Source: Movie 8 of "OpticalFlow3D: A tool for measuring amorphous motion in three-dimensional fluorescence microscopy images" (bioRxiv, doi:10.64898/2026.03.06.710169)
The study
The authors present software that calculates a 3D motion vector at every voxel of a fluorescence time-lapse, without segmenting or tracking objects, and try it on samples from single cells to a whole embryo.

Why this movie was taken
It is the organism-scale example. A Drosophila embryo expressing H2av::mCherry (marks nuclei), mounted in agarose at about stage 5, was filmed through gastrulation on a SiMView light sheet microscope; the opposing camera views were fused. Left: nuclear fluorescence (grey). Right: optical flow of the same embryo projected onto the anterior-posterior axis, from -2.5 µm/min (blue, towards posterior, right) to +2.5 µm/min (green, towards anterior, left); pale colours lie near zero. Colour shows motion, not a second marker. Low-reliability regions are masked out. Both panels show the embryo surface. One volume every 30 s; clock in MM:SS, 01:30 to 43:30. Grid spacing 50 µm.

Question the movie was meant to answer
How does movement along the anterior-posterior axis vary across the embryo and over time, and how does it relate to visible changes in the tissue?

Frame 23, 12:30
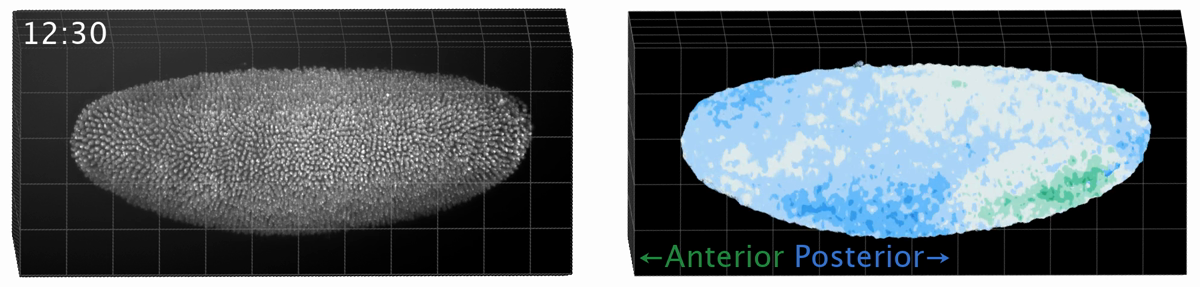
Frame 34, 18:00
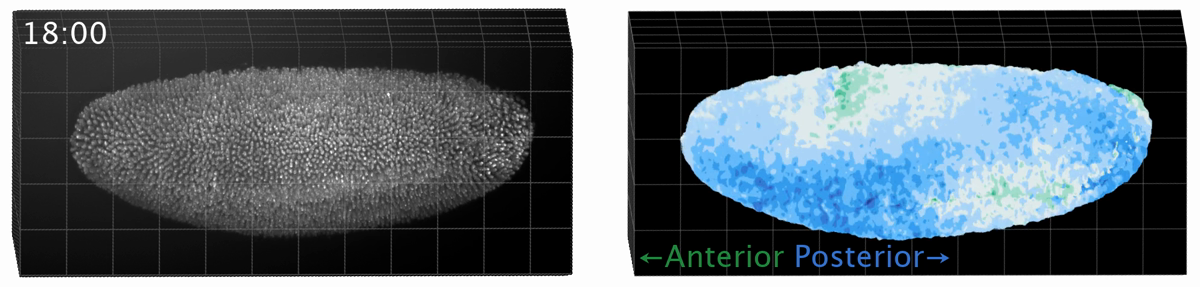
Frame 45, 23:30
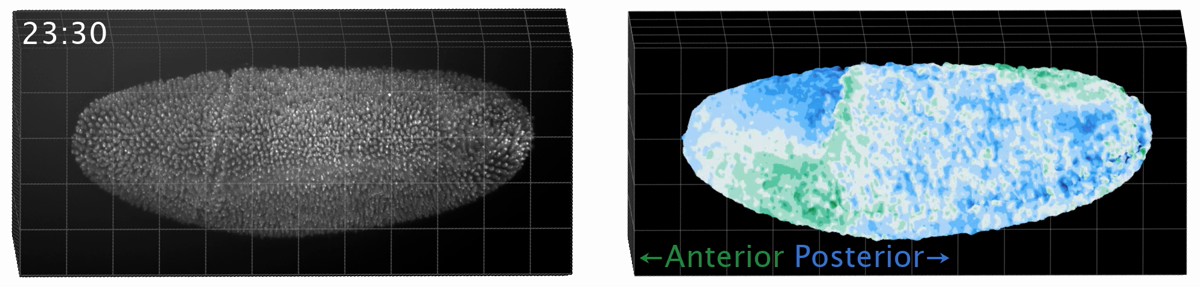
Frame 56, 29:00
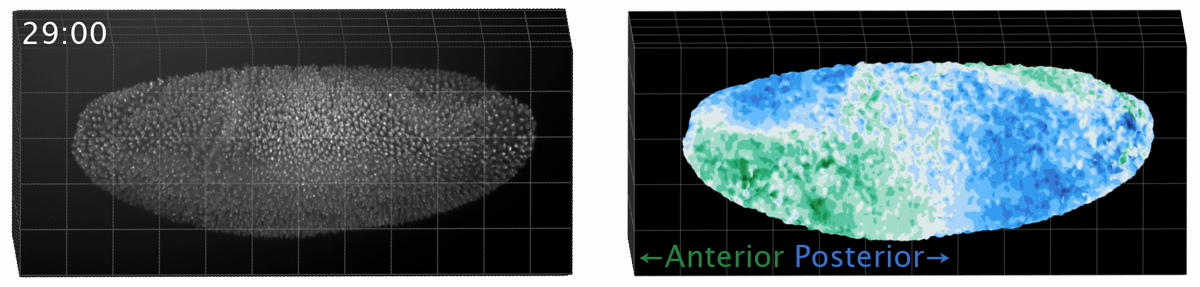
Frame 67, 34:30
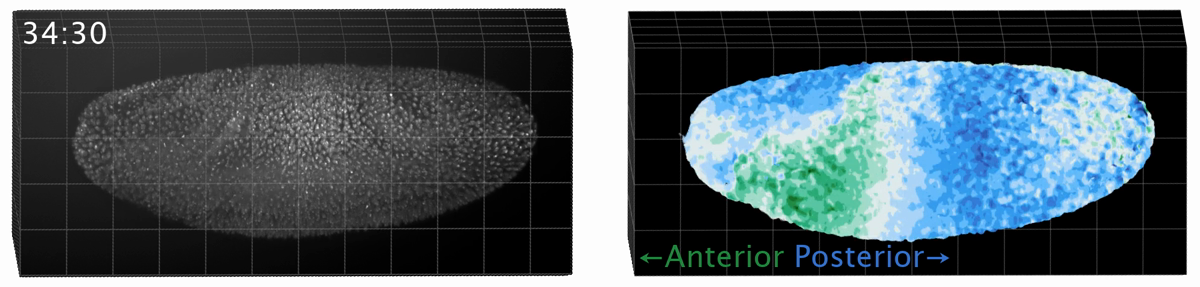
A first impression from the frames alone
Ventral head tissue reverses within about 3 minutes while dorsal head keeps its direction. Seen: ventral head tissue is strongly posteriorward at 20:30, slows by 21:30 and is anteriorward by 23:00-23:30, then spreads toward the snout and back past the furrow. Dorsal head stays posteriorward throughout. Inference: a symmetric furrow pull cannot do this. Candidates are push from the extending germband, return flow in a sealed sheet, or release of mesoderm tension. The flow is continuous across the furrow, which favours germband push. The speed of the switch is notable because the furrow, trunk acceleration and the late part of ventral gathering all overlap then.

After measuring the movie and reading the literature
Lower head of fly embryo reverses direction
About 23 minutes into this movie of one gastrulating fruit-fly embryo, cells on the lower side of the head stop moving tailward and start moving snoutward within a few minutes while the upper head speeds up tailward, which fits a known handover between two embryo-wide flow patterns, although its cause was not tested.

The cause could not be tested: there is one wild-type embryo and no perturbation. What follows is what is seen, then what is inferred.

During fly gastrulation the ventral furrow first draws surface cells to the belly; then the germband narrows and lengthens. This movie catches the head at the handover.

The reversal is real in the anterior ventral head. Colour reverses in 43 of 43 ventral-head boxes. Independent nuclear correlation reverses in 32 of 43: all 22 in the anterior half, but only 10 of 21 near the cephalic furrow, where nuclei and colour disagree. Of 16 nuclei followed from 20:00 to 26:30, 12 reverse, typically at 23.5 min. In the lower band, 17 of 28 tracks run tailward before, 10 of 11 snoutward after. Mid-head colour goes from -1.3 to +0.8 µm/min between 20:00 and 24:30. A deeper section and the dorsal-ventral projection agree, but show the same embryo. Drift and repeated frames do not explain it.

The dorsal head keeps its direction (14 of 16 boxes) but not its speed: it nearly stops, then accelerates tailward as the ventral head turns. The head's sense of rotation changes.

Timing suggests an embryo-wide switch. Posterior ventral tissue turns first, at 17.9 min in colour and between 15.5 and 17.5 min in nuclei (14 of 28, then 1 of 28 boxes still anteriorward). Trunk convergence then rises more than fivefold between 19:30 and 22:30, and the head turns as it levels off. A pull into the cephalic furrow cannot explain the anterior ventral head moving away from it. Loss of ventral-furrow tension alone is less likely, since convergence is at its height, but it probably contributes. Forward displacement by the germband remains inference; the near-furrow strip it must cross is exactly where evidence is weakest.

Several things went against my first reading. Nuclei show no spread from furrow to snout. Behind the furrow the early tailward phase is absent in nuclei. The anterior ventral trunk mostly does not reverse. Lateral head is mixed. Colour speeds are two- to threefold too low where motion is fast.

Figure 6C shows the end state at 26:30 without comment; the text read does not describe the reversal. Known work reports ventral-furrow flow giving way to four vortices and abrupt switching with a sign change of posterior vorticity. What is left is a timed local case and its delay behind the posterior, in one embryo. The cheap next test is to measure both turn times in the published flow atlas, including eve and twist.

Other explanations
Release of ventral-furrow or mesoderm tension as sole trigger (about 0.25). For: the earlier tailward phase fits a furrow pull, and losing that pull must help. Against: the two ends turn 5-7 min apart; the head accelerates snoutward until about 28-30 min; trunk convergence is at its height, not ending, at the turn; twist embryos are reported in text to keep a germband-extension flow module (head part not inspected).

Cephalic-furrow pull as driver (about 0.1). For: dorsally both sides converge on it, and 11 of 21 near-furrow ventral boxes still move towards it by nuclei. Against: the anterior ventral head moves away from it (22 of 22); tissue behind it ends moving the same way (12 of 12); eve mutants are reported to keep a stationary germband-extension flow profile.

Head mitotic domains (<0.05). Reported to start about 20 min after gastrulation. My bright-spot count does not rise near 23 min but had no positive control, so it does not count as a test.

Optical-flow artefact, drift or roll for the anterior ventral head (<0.03): nuclei, a deeper section and opposite dorsal motion agree. For the near-furrow strip an optical-flow or a correlation (aliasing) error, or different depths shown by the two panels, remains open.

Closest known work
Nearest: PMC12791008 (DynamicAtlas 2025; opened; figures not seen). Many wild-type embryos show rapid consecutive transitions between stationary ventral-furrow and germband-extension modules; at that transition posterior vorticity 'exhibits a clear sign change'. Same: an abrupt, stereotyped flip. Differs: the posterior is named, not the head; no posterior-to-head delay in passages read.

PMC5843464 (Streichan 2018; opened; figures not seen). Ventral-furrow flow with ventral sink, then germband extension with two saddles and four vortices, two anterior; effectively incompressible sheet. Same: before and after states. Differs: no timed ventral-head turn in passages read.

PMC12527943 (opened): flow at the head-trunk boundary, posteriorward head flow, diverging trunk, furrow as sink; snoutward ventral head not described in passages read.

PMC12527948 (opened): compression from mitotic domains and germband.

PMC5386319 (opened): furrow as barrier; head motion small; ventral anteriorward backflow in some simulations.

PMC4636290, PMC11081494, PMC4846315 (opened): invagination and extension, mainly trunk.

Left as new: the timed ventral-head turn and its delay behind the posterior, in one embryo.

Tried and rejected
Rejected from my first version: that the turn starts beside the furrow and spreads to the snout (colour only; nuclei give no dependence on position, r = -0.09), and that the ventral trunk to 45% length joins the reversal (6 of 16 boxes). The reader's 'flow is continuous across the furrow' is seen in colour ventrally but not established by nuclei (10 of 21 boxes in front), and dorsally the furrow is a sharp break. Two-frame-lag correlation aliased where motion was fast; one-frame lag with a 0.45 correlation cut was used instead. First tracking pass was contaminated by static grid crossings and redone with the grid masked. Mitotic count uninformative. Six literature searches, matching titles and abstracts only, found no timed ventral-head reversal.

